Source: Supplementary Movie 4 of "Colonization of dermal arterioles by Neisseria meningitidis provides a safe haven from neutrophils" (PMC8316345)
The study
The authors graft human skin onto immunodeficient SCID/Beige mice, so that human dermal vessels carry mouse blood, infect the mice intravenously with N. meningitidis, and image the graft in the living, anaesthetised animal by spinning-disk confocal microscopy to study how neutrophils respond to bacteria inside vessels.

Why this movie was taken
It is part of a closer look at infected human venules. Grey is the human endothelium (UEA-1 lectin), magenta is mouse neutrophils (injected anti-Ly-6G antibody), and green is iRFP-expressing N. meningitidis. Images are described as maximum intensity z-projections. The file opens with a title card and contains more than one field of view, shown in succession. The first was imaged at 3 h post-infection, scale bar 20 µm; the final frame has a 10 µm scale bar. The clock reads hh:min:sec and shows 05:00:00 in the last frame. The frame interval is not stated for this movie, and it is unsure whether every clock counts from infection.

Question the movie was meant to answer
How do neutrophils behave in an infected human venule, where are they, and does anything change in the bacteria over time?

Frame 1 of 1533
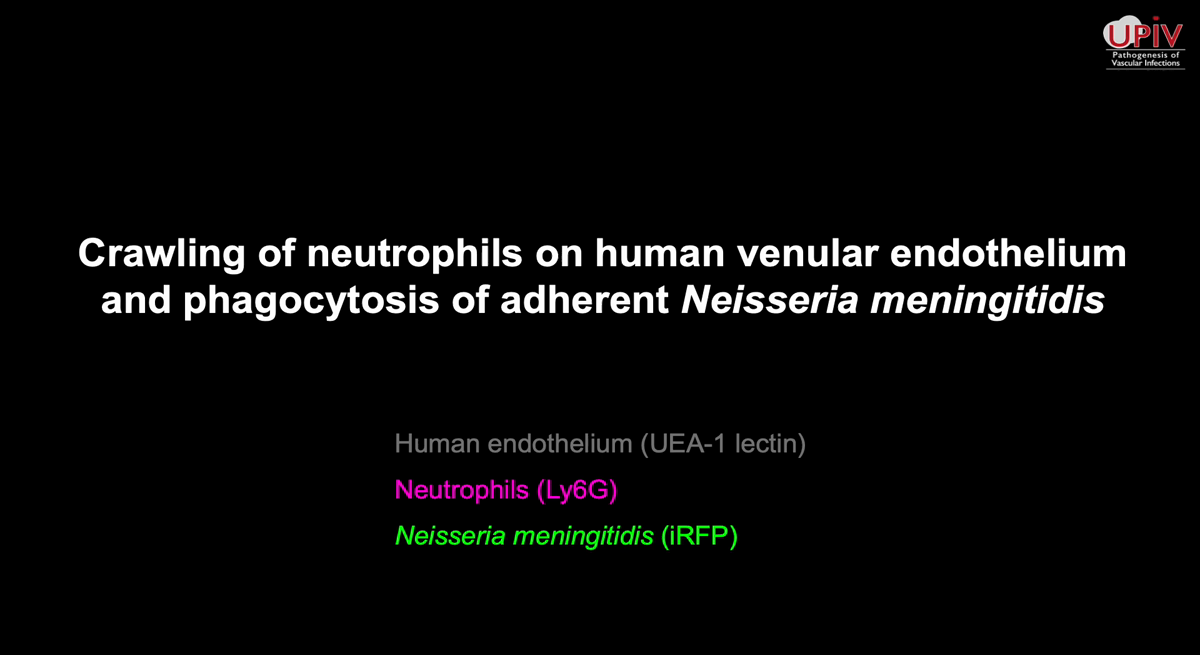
The system is a human dermal venule, still lined by human endothelium but perfused with mouse blood, in which mouse neutrophils meet *Neisseria meningitidis*. The human lining matters because, in other work, meningococci attach through type IV pili to endothelial receptors in a human-selective way, then multiply as aggregates that can fill the lumen. UEA-1 binds fucosylated glycans on human endothelium and so outlines the human vessel wall, anti-Ly-6G marks the neutrophil surface, and bacterial iRFP reports the meningococci.

In inflamed venules generally, endothelial selectins slow passing neutrophils, and integrins such as Mac-1, binding ICAM-1, let them arrest and crawl. Here that needs mouse leukocyte receptors to engage human ligands. The experiment asks whether neutrophils do so, whether they reach adherent bacteria, and whether they engulf them. Real uptake should show as bacteria leaving the wall and travelling with a neutrophil. Overlap alone would be weaker evidence, since a z-projection superimposes cells at different depths.

No cells are visible yet: this is the title card, naming the three labels and stating the authors' reading, crawling and phagocytosis of adherent bacteria. The first vessel, at 3 h after infection, has probably had time for colonisation, but its state remains to be seen.

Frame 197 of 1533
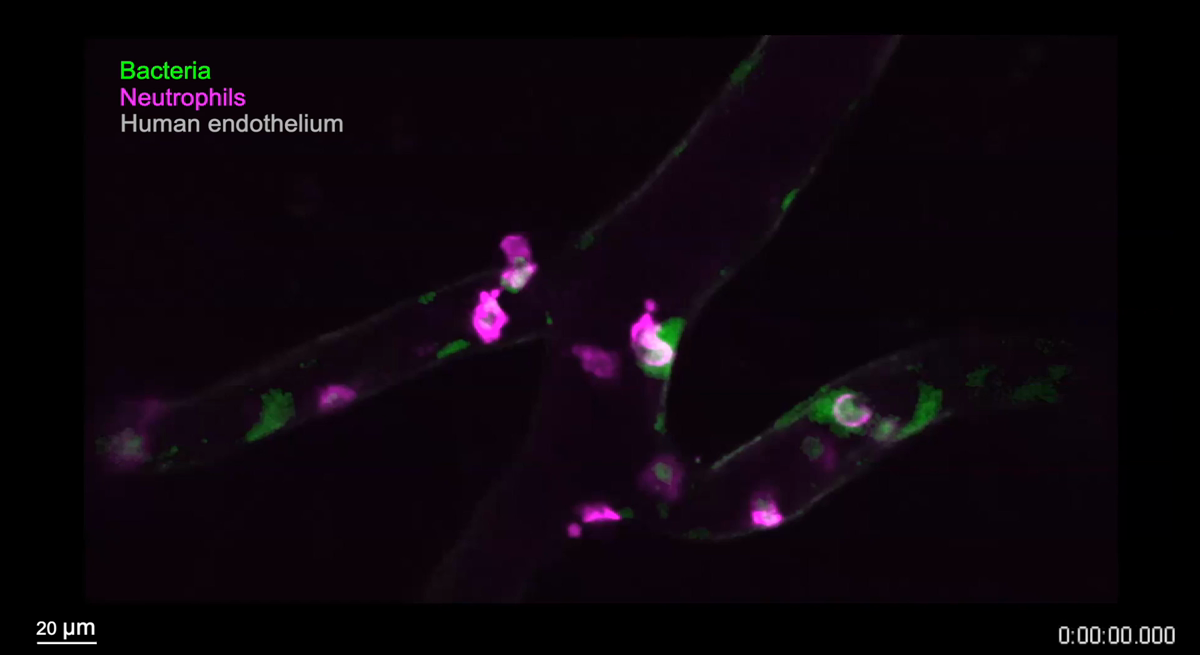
By 3 h, the meningococci have colonised this branched human venule and mouse neutrophils have already reached them. iRFP patches line the UEA-1-marked wall, small and scattered along the wide trunk but larger in the side branches, probably because slower local flow favours attachment and growth there, although flow is not measured.

About ten Ly-6G-positive cells lie in or beside the vessel, several against the wall, so mouse neutrophils are evidently recruited to human endothelium. Some are irregular with protrusions, as expected of polarised, adherent cells, while others are round. At the branch point, one overlaps a bacterial aggregate that extends beyond it on both sides. In the right branch, a Ly-6G ring surrounds bacterial signal next to a larger patch, which fits uptake but could also be a cell lying over bacteria in projection.

This is the start of a 20-min series, with its clock at zero, so neither crawling nor engulfment has yet been shown.

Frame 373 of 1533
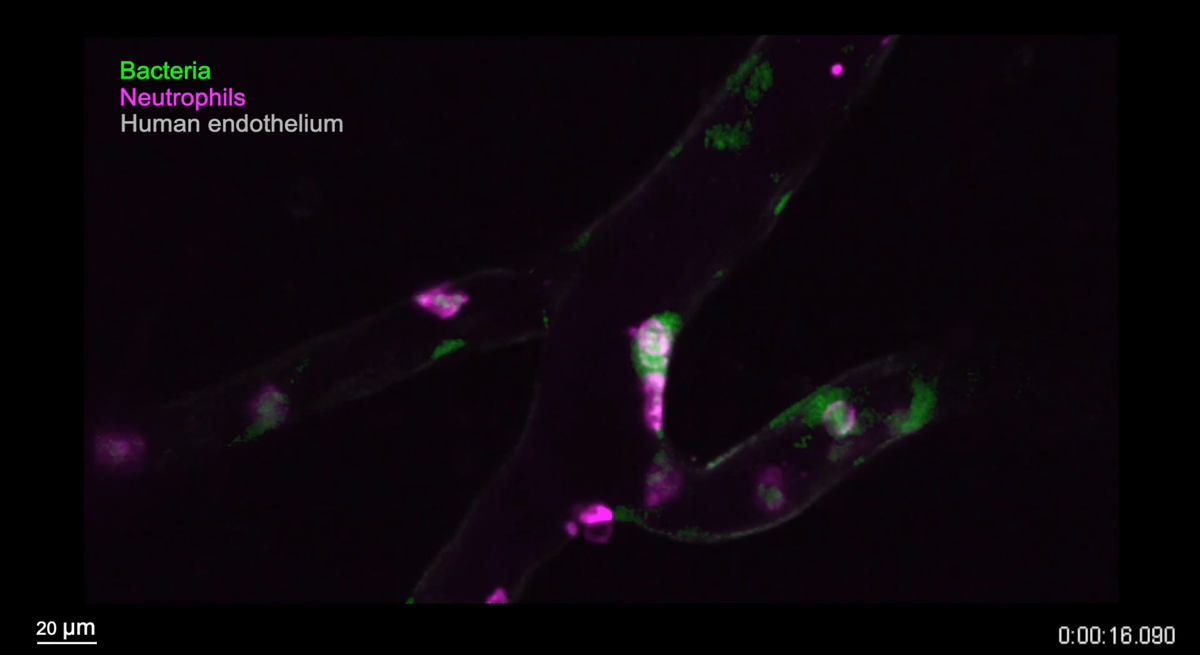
The neutrophils are crawling over the infected endothelium and taking wall-bound meningococci as they go. In the trunk, one neutrophil stretches with a tail trailing behind it, reaches the wall just below the junction aggregate, rounds up, then elongates along the thin bacterial strip there, as a migrating cell does when actin pushes its front and myosin retracts its rear. The neutrophil on the aggregate stays put but overlaps more of it.

In the left branch, one neutrophil covers the large bacterial patch, whose visible area shrinks; this suggests uptake, although masking could contribute. A second, already carrying bacterial signal, leaves the sampled depth, returns at the branch's upper wall and crawls to a small separate patch. It touches the patch and, one time point later, the patch is no longer separate and bacterial signal reaches the cell's front, as engulfment predicts. A third moves about 47 µm beyond the marked wall with its iRFP cargo before fading; it may be leaving the venule or using an unlabelled path.

New patches in the upper trunk coincide with loss of distal right-branch signal, so a focus shift is likelier than growth. Read as seconds, the clock would imply 3–11 µm/s, far too fast for crawling; read as minutes, it gives 3–11 µm/min and fits the 20-min series.

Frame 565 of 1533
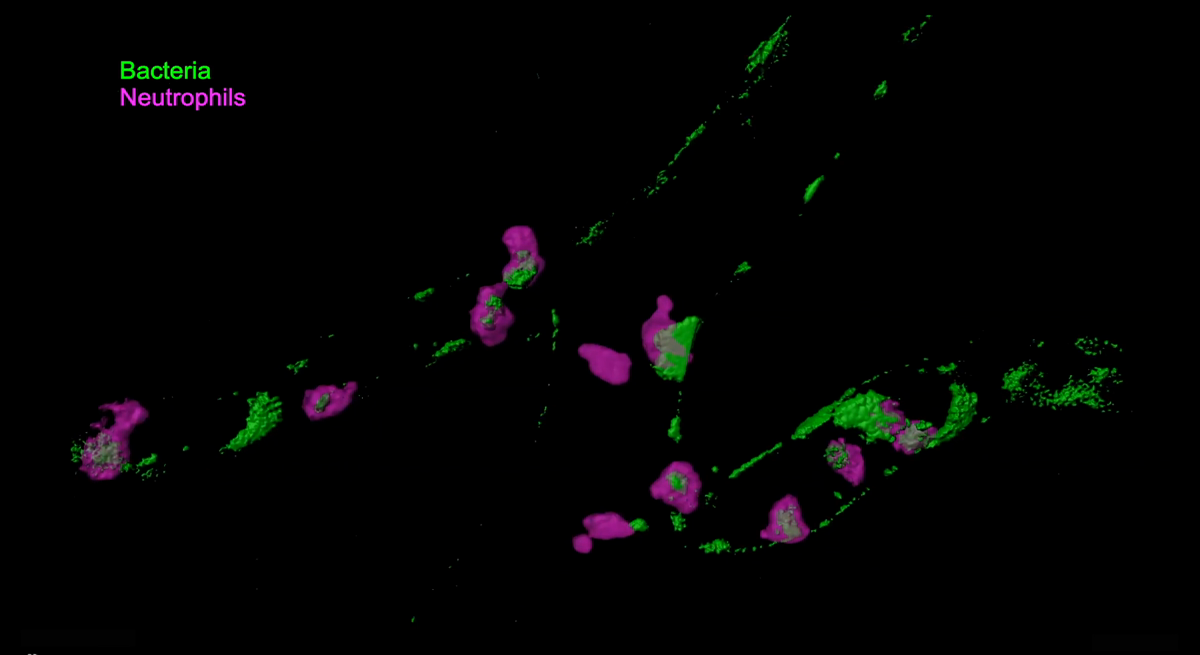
By the end of the 20-min series, the neutrophils remain on or beside wall-bound meningococci. The left-branch neutrophil that reached the small patch draws its bacterial signal into one compact mass and no separate patch is seen, supporting engulfment, although the cell still lies over the site. The neutrophil on the trunk strip draws its rear up against the one on the junction aggregate, one beside the branch point edges into the right branch, and another there appears to stretch toward the large patch.

The series then returns to its first time point, so the reappearing left-branch and distal right-branch bacteria are not regrowth. In the 3D rendering of that moment, most neutrophils are associated with bacterial signal, often dimmed beneath the Ly-6G surface as expected of meningococci in phagosomes, but some carry bacteria that are partly or fully exposed. One trunk neutrophil has none, which argues against uniform dye bleed-through. At the junction, the neutrophil covers only part of an aggregate, and several patches have no neutrophil, so uptake is incomplete. Seen from one angle, bacteria beneath a cell could still look internal.

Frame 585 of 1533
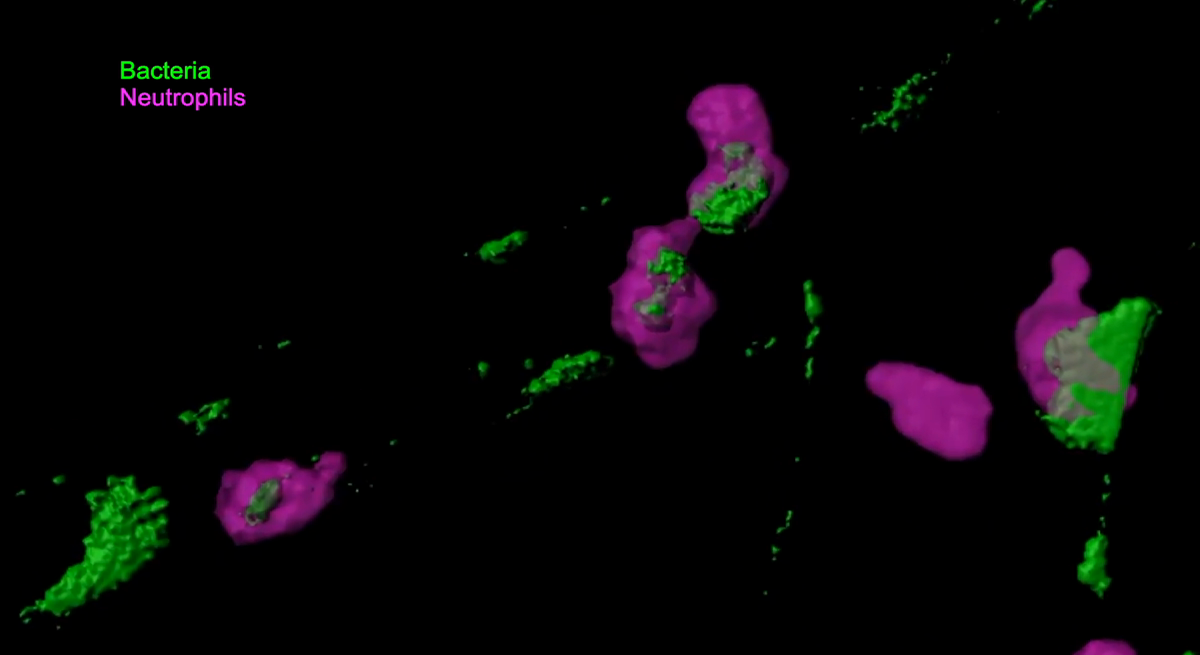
The neutrophils and meningococci do not change over this interval: the same static reconstruction is enlarged, and each cell keeps its shape and contacts. The closer view does separate different degrees of engagement.

The neutrophil beside the left-branch patch holds a small, compact bacterial mass, mostly dimmed beneath its translucent Ly-6G surface, as expected of a phagosome. The two touching neutrophils nearer the junction carry both dimmed and fully exposed bacteria, so some may still be being engulfed or lie on the cell surface.

At the junction, the neutrophil overlaps only one side of the aggregate, whose straight outer edge lines up with bacteria below, probably marking the vessel wall. The neutrophil may be working into a mass too large and firmly attached to swallow whole. Its neighbour remains empty. Dimmed bacteria could still lie behind a cell, so rotation is needed to confirm uptake.

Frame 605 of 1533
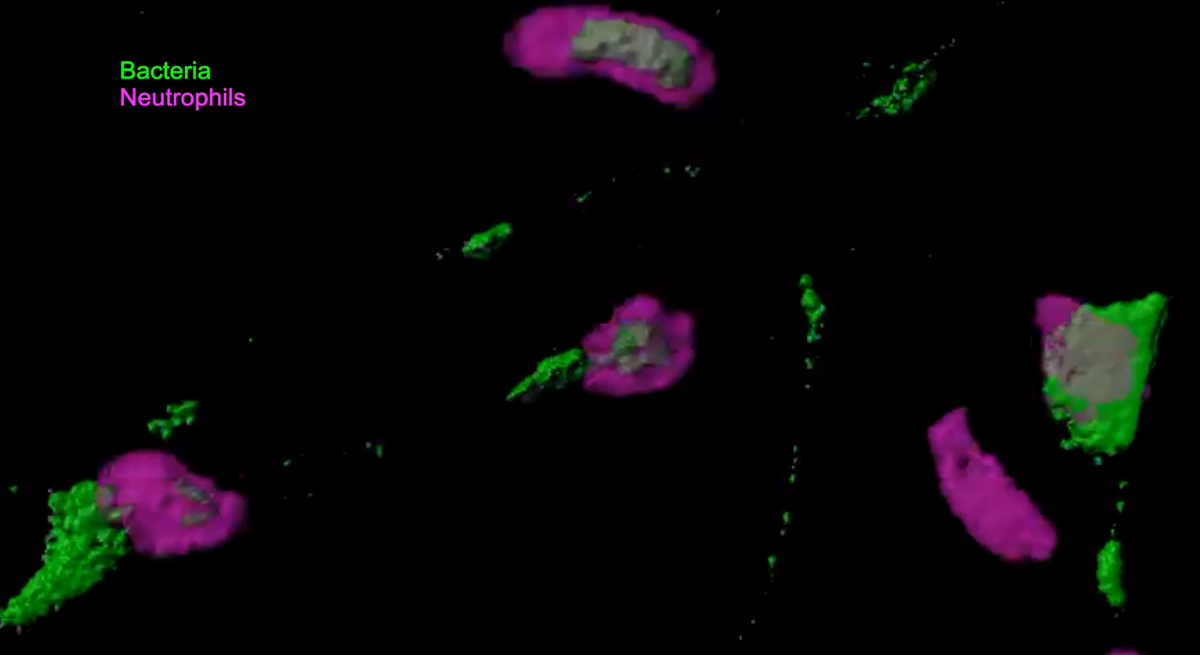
Neutrophils carry meningococci away from where they stood, the clearest sign of phagocytosis in this vessel and stronger than overlap in a still reconstruction. The reconstruction is now stepping through the same 20 min already shown in projection, so these are the same events in more detail, not new ones. Wall-bound patches largely hold position while the neutrophils crawl between them. The upper of the two touching cells parts from its neighbour and travels away with a large bacterial mass; its partly exposed cargo becomes fully dimmed beneath the Ly-6G surface, as if engulfment were finishing, although a turning cell could look similar. Its neighbour draws back toward a wall-bound strip, keeping its own cargo.

The left-branch neutrophil, already loaded, reaches the large patch, and dimmed bacteria now appear at the contact, so it is probably starting on a second target. The junction neutrophil withdraws its protrusion and covers more of the aggregate, which stays anchored. The empty neutrophil elongates and moves away still empty, so being close to bacteria does not guarantee capture.

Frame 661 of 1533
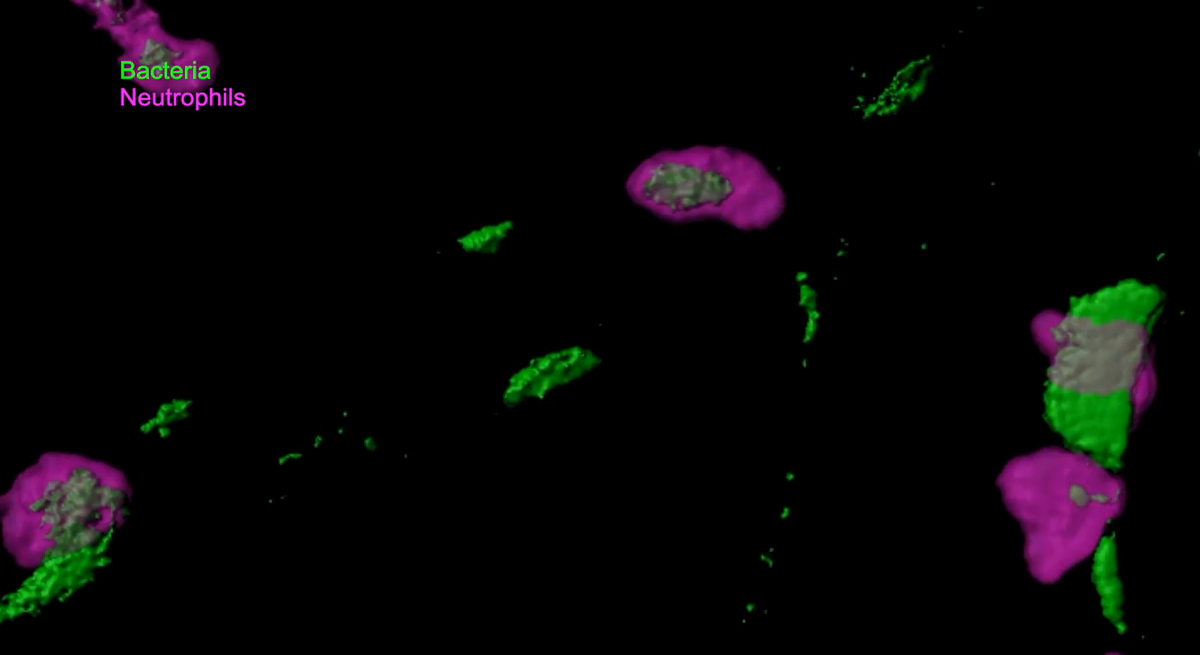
The neutrophils keep working through the wall-bound meningococci, each at its own stage. The upper one crawls steadily away and partly out of view with its bacterial mass still inside, so the cargo travels with the cell. The left-branch neutrophil moves onto the large patch: bacteria beneath its Ly-6G surface increase as the exposed patch shrinks, which fits continued uptake, though some may only be covered.

The formerly empty neutrophil shortens its tail, rounds up and wedges between the junction aggregate and the strip below. It now holds a small bacterial signal that persists, perhaps its first capture, or sparse bacteria beneath it. The junction neutrophil shows edges on both sides of the aggregate, gripping its middle while both ends stay exposed.

The middle neutrophil leaves its strip largely uneaten. Its cargo vanishes while the cell looks thin and ragged, then returns; rapid killing and re-uptake is unlikely, so it probably moved briefly through a poorly sampled depth.

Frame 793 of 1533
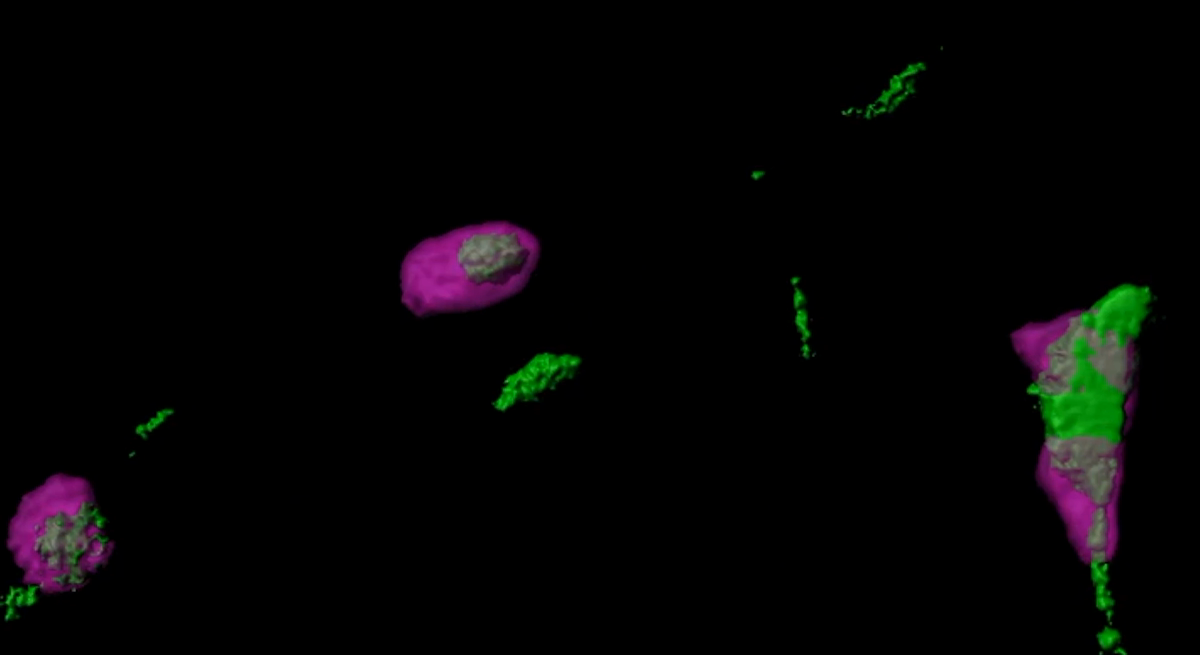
The loaded middle neutrophil crawls across the venule onto another wall-bound meningococcal patch, the one the authors label as phagocytosed. Its front leads while its cargo rides toward the rear, as in a polarised migrating cell. On contact, bacterial signal stretches toward its front, then becomes one compact mass and the separate patch is gone. This fits engulfment, probably into a new phagosome, but the mass now lies over the patch's old site. The cell must move off and leave bare wall to settle it.

The formerly almost empty neutrophil elongates along the strip and covers the aggregate's lower end. Its bacterial signal rises sharply but still follows the strip, suggesting spreading or early uptake rather than finished ingestion. The left-branch patch shrinks to a remnant beside its neutrophil. Tiny deposits untouched by neutrophils also disappear, so fading signal or changed sampling may contribute. The central patch, bypassed by the middle cell, persists.

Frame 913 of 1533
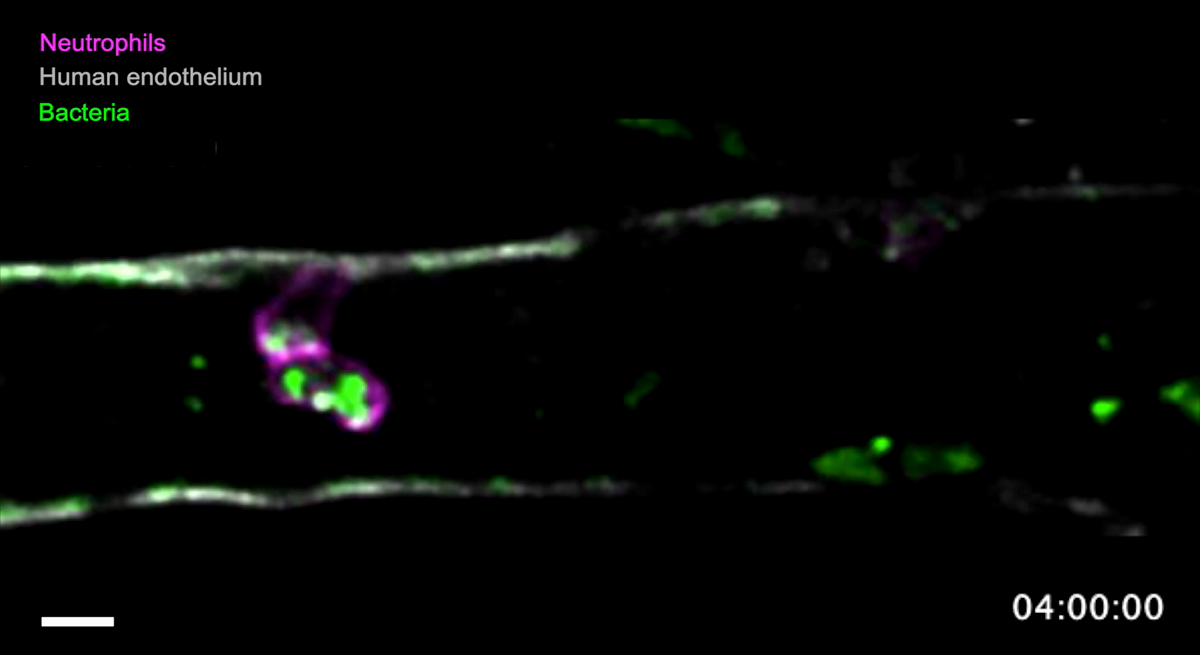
A second venule, at 4 h after infection, shows neutrophils already carrying meningococci, one of them heavily. Two touching neutrophils occupy the lumen: one reaches the wall by a thin, weakly Ly-6G-positive extension, probably a tether or trailing tail, and holds weaker bacterial signal; its partner encloses large, intense bacterial masses within its Ly-6G rim. A third, barely sampled neutrophil lies at the upper wall farther along, with small bacterial spots. UEA-1 marks the endothelium as two thin lines rather than a sheet across the lumen, so this image probably spans little depth. That makes the enclosed bacteria more likely to be in phagosomes than in the overlapping views of the first venule. Some masses look pale, so another label coincides with the bacteria: Ly-6G from the cell surface, or perhaps endothelial glycans taken up with them.

Bacterial signal runs along much of both walls, with larger patches farther along the vessel, many without a neutrophil, so colonisation outstrips local capture. The clock now counts from infection, opening a 60-min series; this single time point cannot show when uptake occurred or whether the bacteria survive it.

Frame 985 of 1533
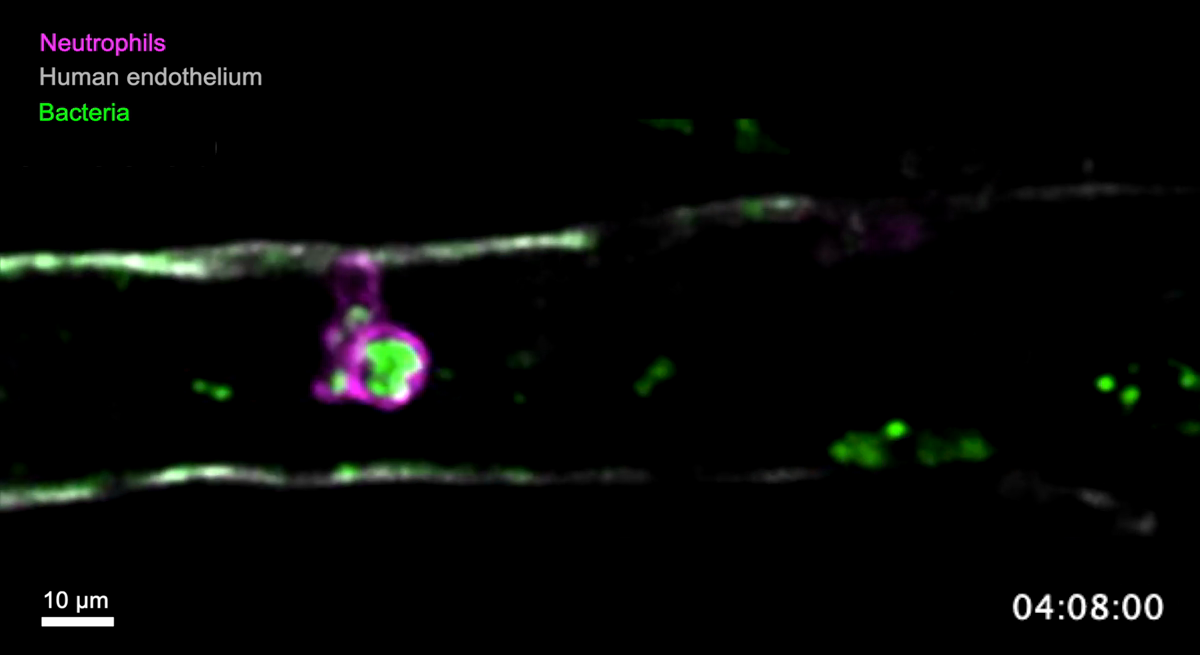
The heavily loaded neutrophil is consolidating its meningococci rather than hunting. As it rounds up, its separate bacterial masses draw into one central mass, roughly 8 µm across, within a continuous Ly-6G rim. Phagosomes may be moving together or fusing, though a turning cell could superimpose separate ones. The bacterial signal stays intense and its area does not shrink, so these 8 min give no sign of digestion; fluorescence alone does not prove survival.

Its partner keeps weaker bacterial signal and remodels around it. The wall extension has lost contact by about 04:04, while the partner spreads along the loaded cell, then an extension reaches the wall again by 04:07:30. Allowing for tissue drift, the pair moves only a few micrometres and is not swept away, so the visible extension is probably not its only anchor; it may adhere above or below this plane.

Wall-bound bacteria largely persist. Farther along, the third neutrophil shows one or two compact bacterial spots until about 04:04:30. The spots go first, while its Ly-6G signal strengthens to 04:06:30 and only then weakens. The cell is probably shifting through the sampled depth, taking its cargo out of view before its edge, rather than digesting it.

